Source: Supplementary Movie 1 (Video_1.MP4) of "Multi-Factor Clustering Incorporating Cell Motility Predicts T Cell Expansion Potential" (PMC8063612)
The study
The authors measure expansion, PD-1 expression, IL-2 secretion and behaviour on patterned surfaces of mixed CD4+/CD8+ primary human T cells, looking for measures related to how well a donor's cells expand in culture.

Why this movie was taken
It illustrates the live-cell motility assay. T cells are seeded in a small chamber on glass printed with 2 µm circular features of antibodies to CD3 and CD28 (red/orange), in a square array 15 µm apart; the area between is coated with ICAM-1. Cells are seen in brightfield, coloured green; green is not a fluorescent reporter. Single panel. The donor is not stated. Blue arrows in later frames were added by the authors to point out selected cells. Methods give 30 s intervals and the supplement a 60 min period; the printed clock runs from 00:00 to 00:30 min in the usable frames, apparently hours:minutes, and this mismatch is unresolved. Scale bar 5 µm.

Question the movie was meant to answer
How do T cells move on this surface over time, and how do they behave around the printed features?

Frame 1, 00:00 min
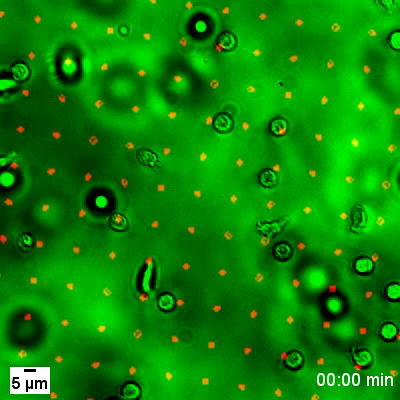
Primary human CD4+ and CD8+ T cells are settling on a surface that offers two competing cues. ICAM-1 between the features binds the integrin LFA-1, giving crawling cells traction as actin pushes the front forward and myosin retracts the rear. Each 2 µm feature carries anti-CD3, which triggers the T cell receptor complex, and anti-CD28, which adds costimulation. In other work, receptor triggering raises calcium and remodels actin, often stopping a T cell and holding it at the contact. The assay asks whether these cells crawl, find features, and stay or leave.

At the clock's zero, most cells in focus are still round and about 8 µm across, as expected of T cells that have barely spread. A few have already flattened into irregular or elongated shapes with ruffled edges, including one lying between features in the close-up, so adhesion and actin protrusion have begun unevenly. Blurred, strongly ringed bodies are probably cells or other material above the glass, not yet attached.

Several round cells touch or cover a feature, but this does not yet show capture: with cells this wide on a 15 µm grid, roughly a third would overlap one by chance. A still frame cannot show movement or signalling either, so persistence at features is what to watch.

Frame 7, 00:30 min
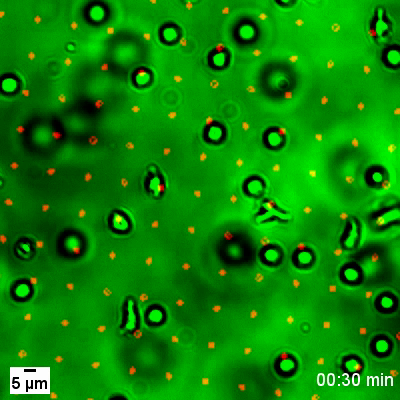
Within one 30 s step the T cells already differ in how actively they move; read as minutes:seconds, the clock matches the stated imaging interval. Most remain round and about 8 µm wide, and those that can be followed shift the same way by roughly 4 to 5 µm. Crawling cells choose their own directions, and a speck lying on the glass does not share the shift, so it probably reflects fluid flow carrying loosely attached cells, rather than motility or stage drift.

Two spread cells break from it. If their identities hold across the gap, the ruffled cell that lay between features went the opposite way, and its three-armed body now reaches a feature, while another irregular cell has come to lie against one. Both fit LFA-1-supported, actin-driven crawling, with the receptor perhaps engaged on contact. One round cell stayed over its feature while its neighbours shifted, consistent with anti-CD3 holding it, although firm LFA-1 or nonspecific sticking would look the same.

More round cells now lie near the glass, probably by settling. The cells' thicker rims come from a focus change, so they do not show activation or rounding.

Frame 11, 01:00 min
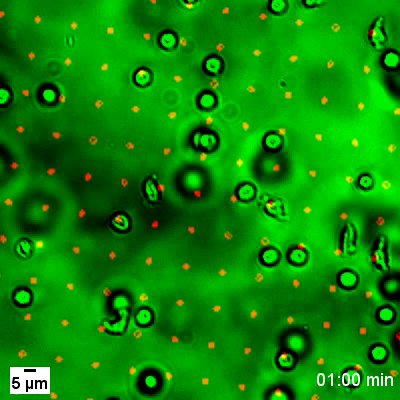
Attached T cells keep remodelling their actin, while many round cells still slide over the glass. The three-armed cell has pulled in its arms to form a compact, ruffled body over the same feature. Staying there while reshaping fits receptor-mediated holding, though LFA-1 adhesion could also hold it. A long cell near the lower-left edge has bent into a hook and swung from one feature toward the next, which suggests a new leading protrusion and no lasting capture.

Many round neighbours shift a few micrometres in broadly the same direction, and at least one slides off a feature it had touched. Two round cells over features hardly move, but neither does one lying just beside a feature. This selective shift points to flow moving weakly attached cells, while others are already stuck with or without a feature.

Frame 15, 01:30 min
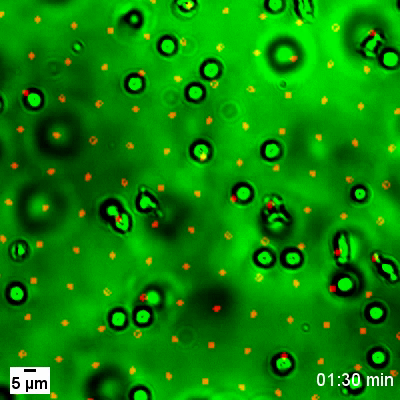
The spread T cells now separate into those that keep a feature and those that crawl off, so touching anti-CD3 does not by itself hold them. The ruffled, formerly three-armed cell keeps its feature, even as a blurred second cell comes to overlap it. By contrast, an irregular cell near the centre lets go of its feature and moves about 5 µm away, trailing a thin process.

Near the right edge, a cell that lay across a feature moves its body off but keeps one end there, against its neighbours' sideways drift. This looks like active crawling with an adherent end, perhaps held by receptor or LFA-1 bonds. A long cell nearby slides onto a feature.

The hooked cell is no longer visible; a round cell sits in its place, so it either retracted or detached and was replaced. Several round cells still drift off features. Roughly 5 µm per 30 s is a plausible T-cell crawling speed.

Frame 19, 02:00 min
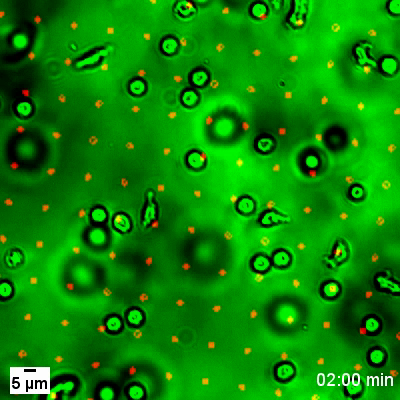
The features act as brief stops rather than traps for most of the crawling T cells. The formerly three-armed cell, if it is the teardrop now in its place, has moved its body just off the feature it had kept, with a tapered tail pointing away. This weakens the earlier case for lasting receptor-mediated holding. At the right edge, the cell tethered by one end has released and moved several micrometres on. A ruffled cell in the upper right has also left its feature and extends an arm toward the next.

The irregular cell that had let go now stretches about 13 µm between two features; one end touches the next feature while the other falls short of the one it left, so it is passing on rather than returning. The long cell right of centre shortens but stays over its feature, with a small process, as if actin remodels around a maintained contact. An oval cell keeps its feature while its round neighbour shifts away, consistent with selective adhesion. Receptor engagement could explain these contacts, but so could LFA-1; signalling is not visible. Two elongated cells newly in view probably crawled or settled in.

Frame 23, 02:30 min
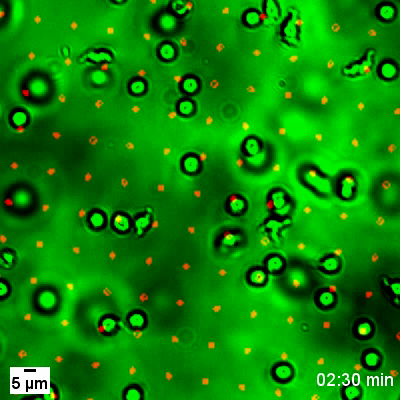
The crawling T cells keep changing shape and exploring, and contact with a feature still doesn't fix their behaviour. The teardrop cell beside its old feature has spread several ruffled arms, as if actin were pushing out several fronts at once instead of one; its tail is gone and its arms reach toward the next feature. The ruffled cell in the upper right has completed its reach and now lies against that next feature.

Two others contract. The long cell right of centre, if it is the round body now there, has pulled back to its feature's edge, leaving a short process, which fits myosin-driven retraction. The irregular cell shortens away from its feature and comes to lie against the oval cell.

The oval cell still holds its feature while round neighbours drift on and off others, suggesting firm adhesion. However, one round cell stays put beside no feature, so LFA-1 or nonspecific sticking may suffice. The blurred paired bodies over features are probably overlapping, settling cells.

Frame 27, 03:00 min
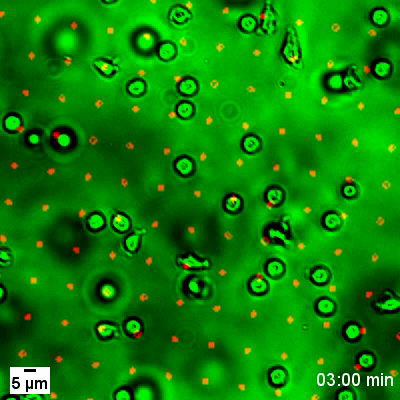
The crawling T cells keep moving between features, and two now look more polarised, with a broad body and tapered tail. The large ruffled cell near the top has travelled about 7 µm from the feature it touched, and its broad end now covers the next one. This fits an actin-driven front and a myosin-retracted rear on ICAM-1. The spread cell in the upper left has also moved onto its neighbouring feature.

Other contacts end. The upper-right ruffled cell has pulled off the feature it had just reached, so that contact was brief. The contracted cell right of centre has left its feature, moving farther than its drifting neighbours. The irregular cell has crept around the oval cell, trailing or extending a thin process, while the oval cell still holds its feature, now for several intervals.

One blurred partner has gone from beside a round central cell, supporting overlap but suggesting it drifted past rather than settled there. Thinner rims and clearer cell texture reflect focus, not activation.

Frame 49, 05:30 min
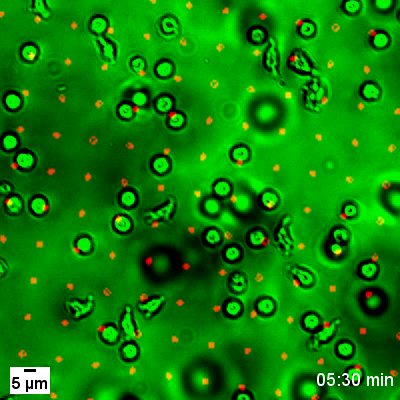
T cells can switch back from rounding up to crawling, and they treat features very differently. The cell just right of the lower centre shows this: it is the former crawler that contracted and rounded by 03:00, and it extends a process within 30 s, elongates, and now touches a feature as a polarised body. It repolarises off a feature, so LFA-1 adhesion and receptor-independent motility probably suffice to rebuild a front and rear.

The irregular cell beside the oval one crosses a feature without stopping and travels about 34 µm in 2.5 min, roughly 14 µm/min. That is faster than the mean of about 5 µm/min reported for activated human T cells on ICAM-1, but within their bursts (PMC3428288). A ruffled cell from the right edge crawls about 28 µm and now covers a feature.

By contrast, the large cell near the top changes shape but keeps its feature throughout, and the oval cell still holds its own, now rounder. Receptor engagement could explain both, yet a lobed cell right of centre also stays put, between features, so slow crawling alone does not prove capture.

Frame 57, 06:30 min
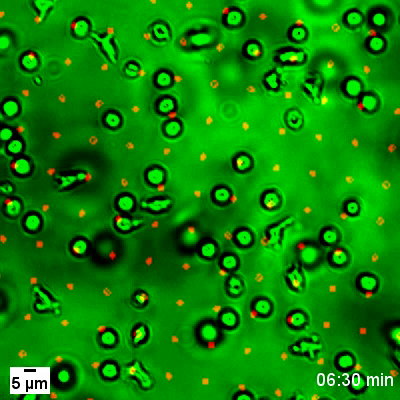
The spread T cells mostly hop between features, with a few holding on. The ruffled cell at the lower left crawls about 15 µm without stopping, and the one at the lower right leaves its feature, touches the next with one end, then spreads several arms beyond it. Turnover this fast fits weak or short-lived receptor bonds pulled off by actomyosin while LFA-1 supports traction.

Contact looks firmer elsewhere. The polarised cell that had resumed crawling shortens over its feature and stays there. The oval cell puts out a tail but keeps its feature. A newly visible elongated cell left of centre swings its body round while one end remains at a feature, as if tethered. The lobed cell right of centre now extends to a feature as a round neighbour shifts off it, so its earlier pause between features was temporary.

In the lower left, two compact cells now cover neighbouring features. One probably contracted from an elongated cell that lay there at 06:00. The other is small and round and probably just settled, since a blurred pair lay above it 30 s before, so a cell on a feature need not have stopped there.

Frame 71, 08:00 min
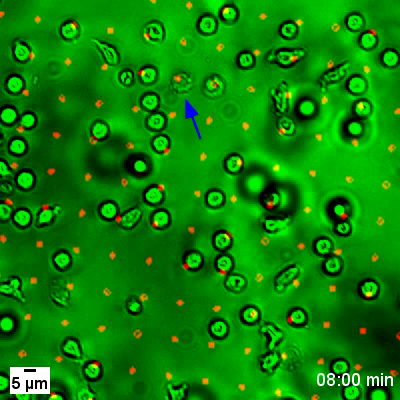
A few T cells have flattened at features, a different response from hopping. In the upper centre, the arrowed cell appears to follow a small round cell seen at 07:00 that became ruffled by 07:30; it now lies pale, broad and roughly round over a feature. Its neighbour, perhaps a cell still above the glass at 07:30, is centred on the next one. In the lower right, a third pale patch begins to show beside a feature where ruffled cells lay at 07:30. Nearby cells keep dark rims, so the low contrast suggests thin bodies, not focus alone. Receptor-triggered actin could drive such radial spreading, as in early synapses, but signalling is unseen and ICAM-1 may contribute.

Elsewhere, holding weakens. The tethered cell left of centre lets go and crawls about 18 µm to another feature; the lobed cell retracts from its contact. Both compact lower-left cells come off their features: the small round one drifts, and the other leaves by 07:00, possibly as the pale, tailed crawler seen at 07:30. Thinness therefore does not require stopping. The large cell near the top shortens and re-extends over its same feature, so it can remodel actin without leaving.

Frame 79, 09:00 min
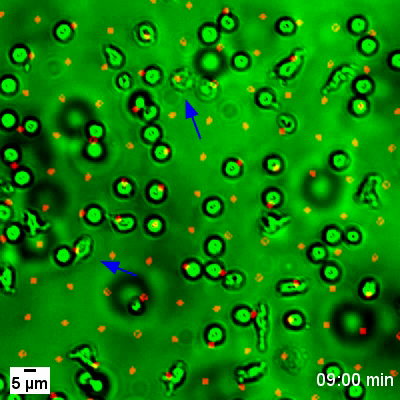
Spreading over a feature now looks adjustable rather than a fixed end state. The arrowed flat T cell in the upper centre keeps its feature, and so does the pale lower-right one, now clearly visible. The upper-centre neighbour, however, shifts about 3 µm, leaving its feature at the edge, which weakens the idea that centred spreading means stable synapse-like arrest. The newly arrowed cell is probably the pale, spread one that lay one feature away. It reaches this feature within 30 s with a broad, thin protrusion, then compacts against it, as expected if actin-driven advance gives way to myosin contraction.

The oval cell left of centre, which has held its feature since the start, stretches to roughly 16 µm with one end beside it, then shortens back, which suggests a tether whose bonds could be receptor or LFA-1. The large cell near the top swings its axis but keeps its feature.

Contraction also happens without a feature: an elongated cell in the upper right becomes wedge-shaped, then nearly round with a short tail, between features. Some round cells may therefore be former crawlers, not just unspread arrivals.

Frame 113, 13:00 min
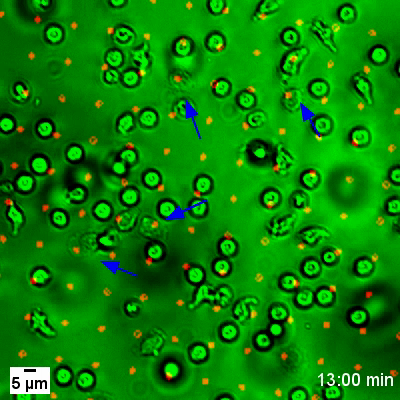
More T cells now flatten and stay over features, so a slower, sustained response stands out from the hopping. The arrowed upper-centre cell keeps its feature and becomes fainter while dark-rimmed neighbours come and go, as expected if actin spreads it into a thin sheet. The unarrowed lower-right sheet also keeps its place beside a feature throughout. The lower-left arrowed cell broadens and pales near its feature, though its edge shifts.

Two more examples arise quickly. A ruffled cell reaches an empty upper-right feature between 11:30 and 12:00, then becomes smoother and compact by 13:00 with the feature at its edge. A pale cell also now covers the newly arrowed feature just below centre; its origin is unclear.

Receptor triggering probably supplies the stop, with LFA-1 aiding spreading, but signalling remains unseen. Feature contact is not decisive: the upper-centre neighbour creeps away, another elongated cell moves on to a further feature, and a pale cell in the lower part of the field lies between features. The large top cell holds its feature without flattening fully, reshaping repeatedly, so holding and flattening can be separate.

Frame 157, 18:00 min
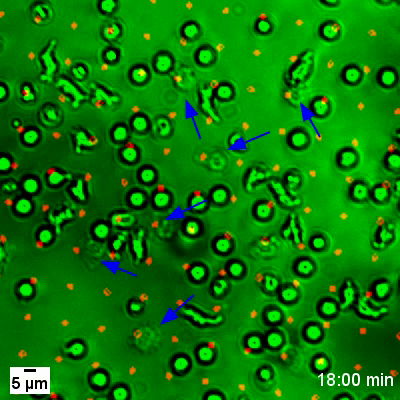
Flattening has become a durable state for a small group of T cells, while more of the others crawl, especially in the upper left. The clearest new stop is central: a ruffled cell reaches a feature at 14:00, lies elongated beside it while a crawler passes at 16:00, and is a round, thin sheet by 17:00. The arrowed lower cell is probably the pale one that lay between features: it shifts about 3 µm within a minute, brings a feature under its edge, then stays and thins. The upper-centre arrowed cell has held its feature for ten minutes, and the lower-right sheet nearly as long. Anti-CD3 probably supplies the stop, while LFA-1 on ICAM-1 helps hold the sheet.

Adhesion still allows small adjustments: the lower-left arrowed sheet slides 4 to 5 µm between 14:00 and 18:00, and the one just below centre slides 3 to 4 µm soon after arriving. Nor is capture always lasting: a pale cell right of centre covers a feature at 16:00 but is gone by 17:00. Below it, another pale cell appears over a feature by 18:00, probably a nearby crawler that flattened within a minute. The compact oval cell also holds its feature without fully flattening, so stopping doesn't require a sheet.

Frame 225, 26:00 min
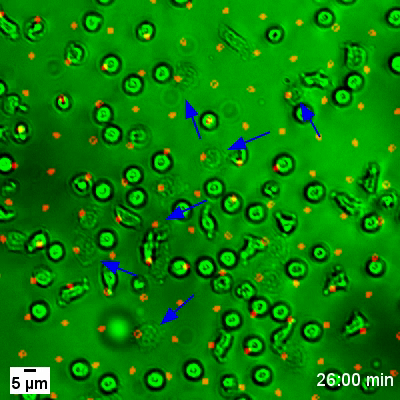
Flattened T cells are accumulating because new ones join while most established sheets stay. The upper-centre, upper-right, central and lower arrowed cells keep their features for another eight minutes, even as crawlers overlap the upper-centre and lower sheets, so their adhesion looks firm. The pale cell right of centre that appeared by 18:00 also persists, although its body slides to one side of its feature. Just below it, a small ruffled cell beside a feature probably flattens between 19:00 and 20:30, then stays. Above the below-centre arrow, a crawler at a feature at 20:30 gives way to a pale sheet by 22:30, and other pale cells lie beside features left of centre by 26:00. Sustained anti-CD3 triggering could trade polarised crawling for radial actin spreading, with LFA-1 gripping the surrounding ICAM-1.

Commitment isn't immediate: a crawler right of centre appears to keep one feature from about 20:30 to 24:30, reshaping without flattening, then moves off. The arrowed sheet just below centre is harder to judge at 26:00, with a crawler and an elongated pale sheet now beside it. Near the top, another pale cell is elongated between two features, so thinning doesn't require a round, synapse-like shape.

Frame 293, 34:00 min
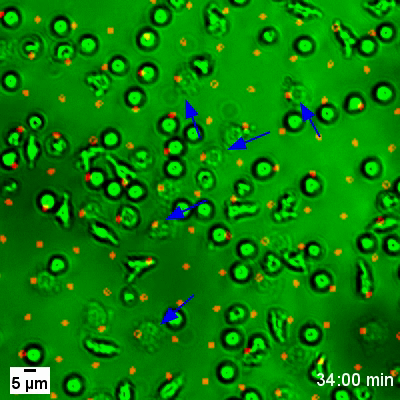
Flattening now looks long-lasting but reversible. Most of the arrowed T cells keep their features for eight more minutes, and the upper-centre one holds as crawlers pass over or beside it. The lower-left sheet, by contrast, lets go, and from 28:00 the authors no longer arrow it. Its feature is at its edge at 27:00; by 28:30 its body has stretched off, it crosses another feature near 30:30, and by 34:00 it has reached a further one, about 27 µm away in seven minutes. It stays pale along the way, so a flat cell can regain slow motility, near 4 µm/min. Weakened receptor contact or renewed front-rear polarity could explain this.

Just above, another sheet draws out a tail about 29:00, then pulls it back without leaving, as if its anchor resisted actomyosin pulling. Its neighbour, the oval cell, reshapes at its own feature without fully thinning.

Recruitment continues: by 29:00 a pale cell lies beside a lower-right feature, possibly the crawler seen there earlier. The elongated pale cell between features near the top is gone, so thinning alone doesn't secure a cell.

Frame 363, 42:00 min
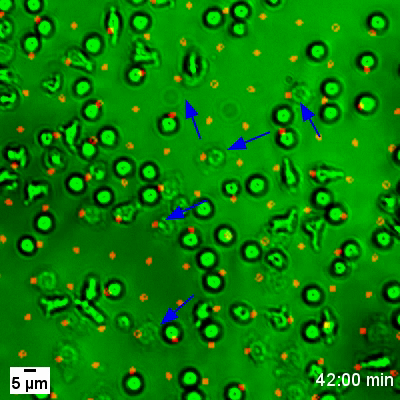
Most flattened T cells keep their features for another eight minutes, while a few let go and at least one more joins. The central, upper-right and lower arrowed sheets stay put. The upper-right one becomes a compact disc after a crawler brushes past, so a sheet can shrink without losing its hold. The upper-centre sheet is repeatedly covered by crawlers, but its rim shows again at 40:30 to 41:30, still beside its feature, and at 42:00 an elongated cell lies partly over it. It therefore withstands contact from several crawling cells.

The clearest recruit is low in the field, below centre. A ruffled cell is at a feature at 34:00. At 36:30 a body about 28 µm long stretches away with one end there, and by 38:00 a thin, pale cell occupies it and stays. One end was probably anchored by receptor and LFA-1 bonds while actomyosin pulled the other, then recoiled or broke free, though two cells joined by a strand could look similar.

In the lower left, the sheet that had crept before has left its feature. A pale cell about 20 µm away may be the same one, creeping again.

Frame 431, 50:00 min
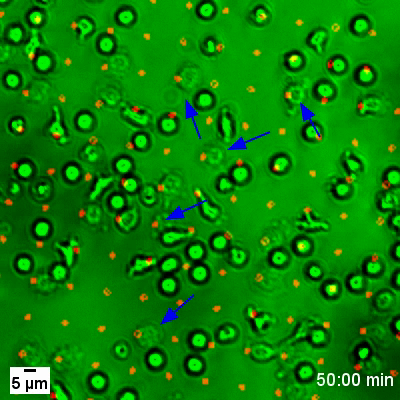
The established flattened T cells hold as crawlers pass over them, and a few more may have joined. The upper-centre arrowed sheet is fully in view again by 44:30 with the same feature at its edge. The central and lower arrowed sheets also stay; the upper-right one becomes more ragged but keeps its feature. The arrowed cell below centre is very thin but still at its feature at 49:00, before a crawler covers part of it at 50:00.

Right of centre, the broad pale cell beside a feature at 43:30 is not new: it is the sheet held there since 18:00, uncovered as ruffled crawlers move off it, and it remains beside the other long-lived sheet one feature away. In the upper left, pale cells lie beside three features by 50:00, two of them close to where ruffled crawlers gathered at 48:30. Rapid flattening could explain these, but crawlers may have hidden existing sheets there too.

A lower pale cell stretches into a spindle with one end at its feature, suggesting that renewed polarity pulls against a receptor- or LFA-1-mediated anchor. Many round cells still drift past, so the population remains mixed.

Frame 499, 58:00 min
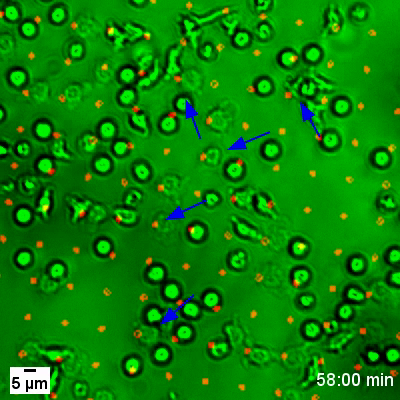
The T cells stay divided between firmly held sheets, crawlers and drifting round cells, and sheets are still forming. The clearest new one is just above the central arrowed sheet: an elongated cell at a feature at 55:00 appears pale by 56:30 and broad by 58:00. Probably receptor triggering replaces its polarised actin with radial spreading, while LFA-1 grips ICAM-1. A ruffled cell in the upper left also seems to have flattened beside its feature.

The upper-centre, central and lower arrowed sheets keep their features, and the unarrowed lower-right one has now held its place for some fifty minutes. The very thin one below centre reappears after a crawler crosses its feature at 54:00. Crawlers hide the upper-right one. The lower spindle, still drawn out at 55:30, has shortened back to its feature, supporting an anchor that resists actomyosin pulling.

Holding still isn't universal: one upper-left sheet has left its feature, and a similar pale cell lies about 15 µm away beside another, possibly the same cell creeping.

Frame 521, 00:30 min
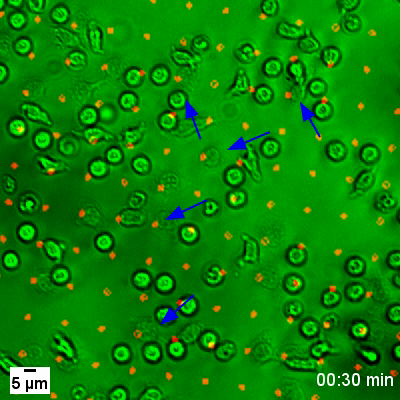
After an hour, T cells are still divided between holding and crawling. The clock passes 59:30 and restarts at 00:00, which matches 60 minutes of 30 s imaging and settles the minutes:seconds reading.

The central, lower and below-centre arrowed sheets keep their places; crawlers partly cover the two upper ones. The compact oval cell stretches into a spindle by 59:00, then broadens by 00:00 with its feature still at one end, as if actomyosin pulls against receptor or LFA-1 bonds.

The broad pale cell above the central sheet, counted earlier as a clear recruit, was not a lasting one. Its place is empty, and an elongated pale cell touches that feature from the other side, perhaps the same cell repolarised. An upper-left sheet has also left its feature.

Nearby, one crawler touches a feature at 59:00, then moves about 14 µm away in 90 s, while two others arrive at features. Exchange therefore continues, probably because receptor contact must outlast actin-driven motility to hold a cell.

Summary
T cells on this surface balance actin-driven crawling, with LFA-1 gripping ICAM-1, against the stop signal that anti-CD3 and anti-CD28 can deliver at each feature. At 00:00 most cells are round and barely spread, and for the first minutes many slide together, by 4 to 5 µm in the first 30 s, probably carried by flow. A few ruffled cells extend fronts, retract rears and visit features briefly (01:30–06:30), one at about 14 µm/min, and at least one rounds up and then crawls again. Around 08:00 a few cells flatten at features. By 13:00–26:00 thin sheets accumulate, as expected if receptor triggering replaces polarised crawling with radial spreading; one central cell goes from ruffled arrival to round sheet between 14:00 and 17:00. Most established sheets keep their features while crawlers pass over them, the upper-centre and lower-right ones from about 08:00 to the end. Others let go and creep on while still thin (28:00–34:00). The clock restarts after 59:30, confirming about an hour in minutes:seconds. At the final 00:30, sheets, crawlers and round cells still coexist. Receptor signalling itself was never visible.

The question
The movie answers this partly. T cells crawl individually, changing shape and often direction, while many round cells mostly drift. At features they pass over, pause and leave, hold while reshaping, or flatten and stay. Brief visits show at 02:00–06:30; flattening begins at 08:00; lasting sheets show at 13:00, 34:00 and the final 00:30. Most long-lived sheets touch a feature, which fits antibody-mediated capture and matches other spot arrays, where T cells crawling on ICAM-1 halt at activation sites (PMC3954838). But cells this wide often overlap features by chance, and some flattened between them. Without a feature-free or control-antibody surface, a signalling label or full tracking, cause and capture rates stay open. One unstated donor says nothing about expansion.

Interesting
Nearly every long-lived sheet seems to hold its feature at the same edge, its centre typically 3 to 6 µm to one side. A shared direction is not what a cell biology of anchors predicts. The feature map is one still image, and specks on the glass shift by about 3 µm against it during the hour, so misalignment probably explains much of this; I would not conclude that the sheets sit mainly on ICAM-1. I am fairly sure of this. Re-imaging the features at every time point would test it.

Holding and flattening can separate. The compact oval cell appears to keep its feature for most of the hour without becoming a thin sheet, although it stretches repeatedly (06:30–08:30, 22:30, 39:30 and near the end). Cells may differ in signal strength, subset or prior activation. I am moderately sure. Calcium imaging with CD4/CD8 labels, and varied anti-CD3 density, would test this.

Flat cells can leave a feature and creep to another, perhaps as kinapses, in which a T cell signals while moving. The lower-left sheet can be followed doing so at about 4 µm/min (27:00–34:00), so I am fairly sure of that movement, less so of later cases (42:00, 58:00). On larger anti-CD3 spots, naive human T cells stay for hours while still motile (PMC5775504). Calcium imaging with sparse membrane labelling would show whether creeping cells still signal.

